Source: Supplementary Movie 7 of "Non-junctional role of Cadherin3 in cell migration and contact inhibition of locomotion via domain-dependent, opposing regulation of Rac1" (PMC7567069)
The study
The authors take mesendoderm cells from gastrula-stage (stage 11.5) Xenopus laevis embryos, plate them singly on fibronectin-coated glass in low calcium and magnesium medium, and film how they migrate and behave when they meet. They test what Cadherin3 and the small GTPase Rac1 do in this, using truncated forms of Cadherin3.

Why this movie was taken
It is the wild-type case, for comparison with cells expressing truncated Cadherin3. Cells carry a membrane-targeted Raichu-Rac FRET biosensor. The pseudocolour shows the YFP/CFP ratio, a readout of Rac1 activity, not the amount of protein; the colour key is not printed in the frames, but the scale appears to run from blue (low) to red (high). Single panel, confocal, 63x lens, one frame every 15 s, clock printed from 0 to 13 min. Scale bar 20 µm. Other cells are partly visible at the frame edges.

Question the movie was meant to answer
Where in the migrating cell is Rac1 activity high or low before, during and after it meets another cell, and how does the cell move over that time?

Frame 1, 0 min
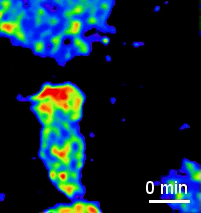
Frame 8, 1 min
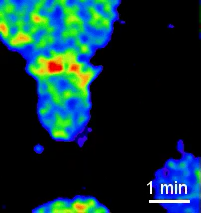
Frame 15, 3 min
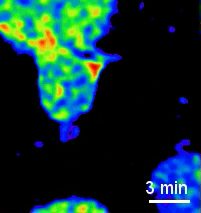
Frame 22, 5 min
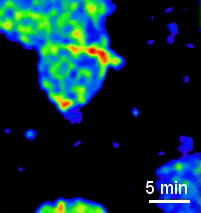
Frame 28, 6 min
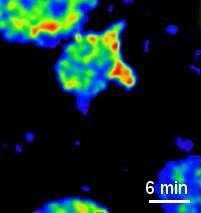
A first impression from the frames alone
The Rac1 front travels round the cell edge in one direction, then swings part of the way back. Seen: the dominant zone starts at the head facing the neighbour, moves to the head's free corner, then to the flank, then to the side facing away. Several steps are linked by continuous high Rac1 along the edge (frames 21 to 27), and new lobes tend to arise on the far side of the previous zone. The turn exceeds 90 degrees in about 10 min. After 11 min the strong zone shifts back the other way along the front. Established: travelling actin and Rac waves and U-turns of an existing front occur in other migrating cells. Inference: this cell may turn by moving an existing front sideways along its cortex rather than suppressing one front and building another, which is not the simplest picture of contact inhibition of locomotion.

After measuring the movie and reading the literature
Active Rac1 front steps around a colliding cell
In the one normal frog cell filmed, the zone of active Rac1 shifts in bursts round the free side after a collision, partly by spreading sideways and partly because the cell body moves past nearly anchored lobes; the paper's own edge plot of this cell already shows the track.

This is one wild-type cell in one collision. The controls the idea most needs, more wild-type collisions and freely turning cells with the biosensor, are not available, and nothing here tests cause.

A mesendoderm cell meets a larger neighbour head-on, turns along its free side and leaves. The first reader said the high-Rac1 front travels round the edge one way, then partly back, so the cell may turn by moving its front sideways.

The one-way shift is real: Rac1-weighted direction goes from 98 to -87 deg clockwise in frames 1-51, at four thresholds. The tail turns only about 20 deg, so the cell is not rotating as a block.

It is not steady travel. The head zone separates into a contact part and a free-corner part that coexist in frames 9-18; the contact part fades in place while the corner hardly shifts. The corner dims at frame 18 but stays present, then grows at frame 19. It becomes an arc, and at frame 28 this splits; the lower lobe becomes the new front and the upper dwindles to a rear spot.

How much is sideways movement? My first hand-picked estimate for frames 24-27 and 43-49 failed on automatic tracking, and I withdraw it. Tracked lobes turn about as much as points fixed to the glass would as the body moves past them. Only the clockwise end of the zone outruns the body, by about 34-43 deg in frames 21-31; afterwards body movement accounts for the turn. About half of newly hot pixels in frames 19-27 are on fresh ground, so outgrowth and spread along existing edge both occur.

The swing back is confined to the last two or three frames beside another cell and is mostly reweighting between patches.

Best account for this cell: selection among lobes of an existing front, limited spread, and body translation (about 70%). Weak links in continuity at frames 18-19, 34 and 45 keep local new activation possible. That contact chooses the lobe is untested.

Of two other biosensor movies, one (deltaE-cdh3) shows a similar shift from head to opposite side, anticlockwise and without escape; the deltaC-cdh3 cell keeps several separate zones. I did not correct these for body movement.

Fig 4E of the source is the perimeter kymograph of this collision, with the same diagonal and split. The text says activity disappears at contact and increases elsewhere. Outside it, the nearest opened paper is PMC10553818, on continuous turning in neutrophil-like cells. What is left as new is a small re-reading of a published plot.

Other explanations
1. One front travels steadily round the cortex (reader's inference). For: nearly unbroken diagonal in the edge plots; margin excess in f21-31. Against: pauses, coexistence, splitting, lobe tracks explained by body movement. 12%.
2. Suppression at contact and independent new front elsewhere (the paper's wording). For: contact zone fades in place; overlap dips at f18-19; f43-47 newly hot pixels are 76% on new ground. Against: corner activity is present in every listed frame f9-22. 14%.
3. Rigid rotation, or body translation alone. Against: tail direction changes only about 20 deg in f11-30; margin excess in f21-31. Translation is, however, a large component of the diagonal after f28. Alone 3%.
4. Display or segmentation artefact. Against: raw frames; authors' independent membrane kymograph. 1%.
Late swing back: contact with or attraction to the lower-right cell, or ordinary fluctuation; three frames cannot decide.

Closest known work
PMC7567069 (source, opened): same cell, same perimeter plot; only the verbal account differs.
PMC10553818 (opened, passages; nearest outside paper): neutrophil-like cells under local PI3K stimulation at one side turn continuously rather than depolarising and repolarising; stimulation at the back gives U-turns or depolarisation; pseudopod splitting is discussed. Differs: cell type, optogenetic cue, no collision.
PMC4761371 (opened, passages): review; Rac1 lost at contact, new protrusion and Rac1 at the free edge; no lateral travel in what I read.
PMC3773336 (opened, passages): neural crest collisions; persisting versus de novo protrusions as a measure; cells can rotate while in contact; no Rac1 edge plot in what I read.
PMC7380942 (opened, passages): front-to-rear Rac/Rho waves in single cells; different geometry.
PMC2913244, PMC3305346: abstracts in search only.
Left as new: the separation of this cell's diagonal into spread, splitting and body movement. That is a re-reading of a published plot from one cell.

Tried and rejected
Went against my own earlier reading: the hand-picked sideways excess in f24-27 (-10 against +5) and f43-49 (-8 against +4) was not reproduced by automatic tracking and is withdrawn; the window tracker can follow the upper half of the arc, so it does not exclude spread at the clockwise end, which a check tests separately.
Automatic watershed failed; hand borders used in the main movie, looser automatic masks elsewhere. The deltaE mask includes debris and at times the neighbour, so that movie rests on frames 14-30 by eye and zone positions. Frame 38 was wrong in a check and fixed in a check. Tail labels after f36 in a check not used. Margin values at threshold 0.7 after f33 jump by up to 50 deg and are not used. Movie 2 has no biosensor. Targeted searches for lateral-front papers found nothing closer.

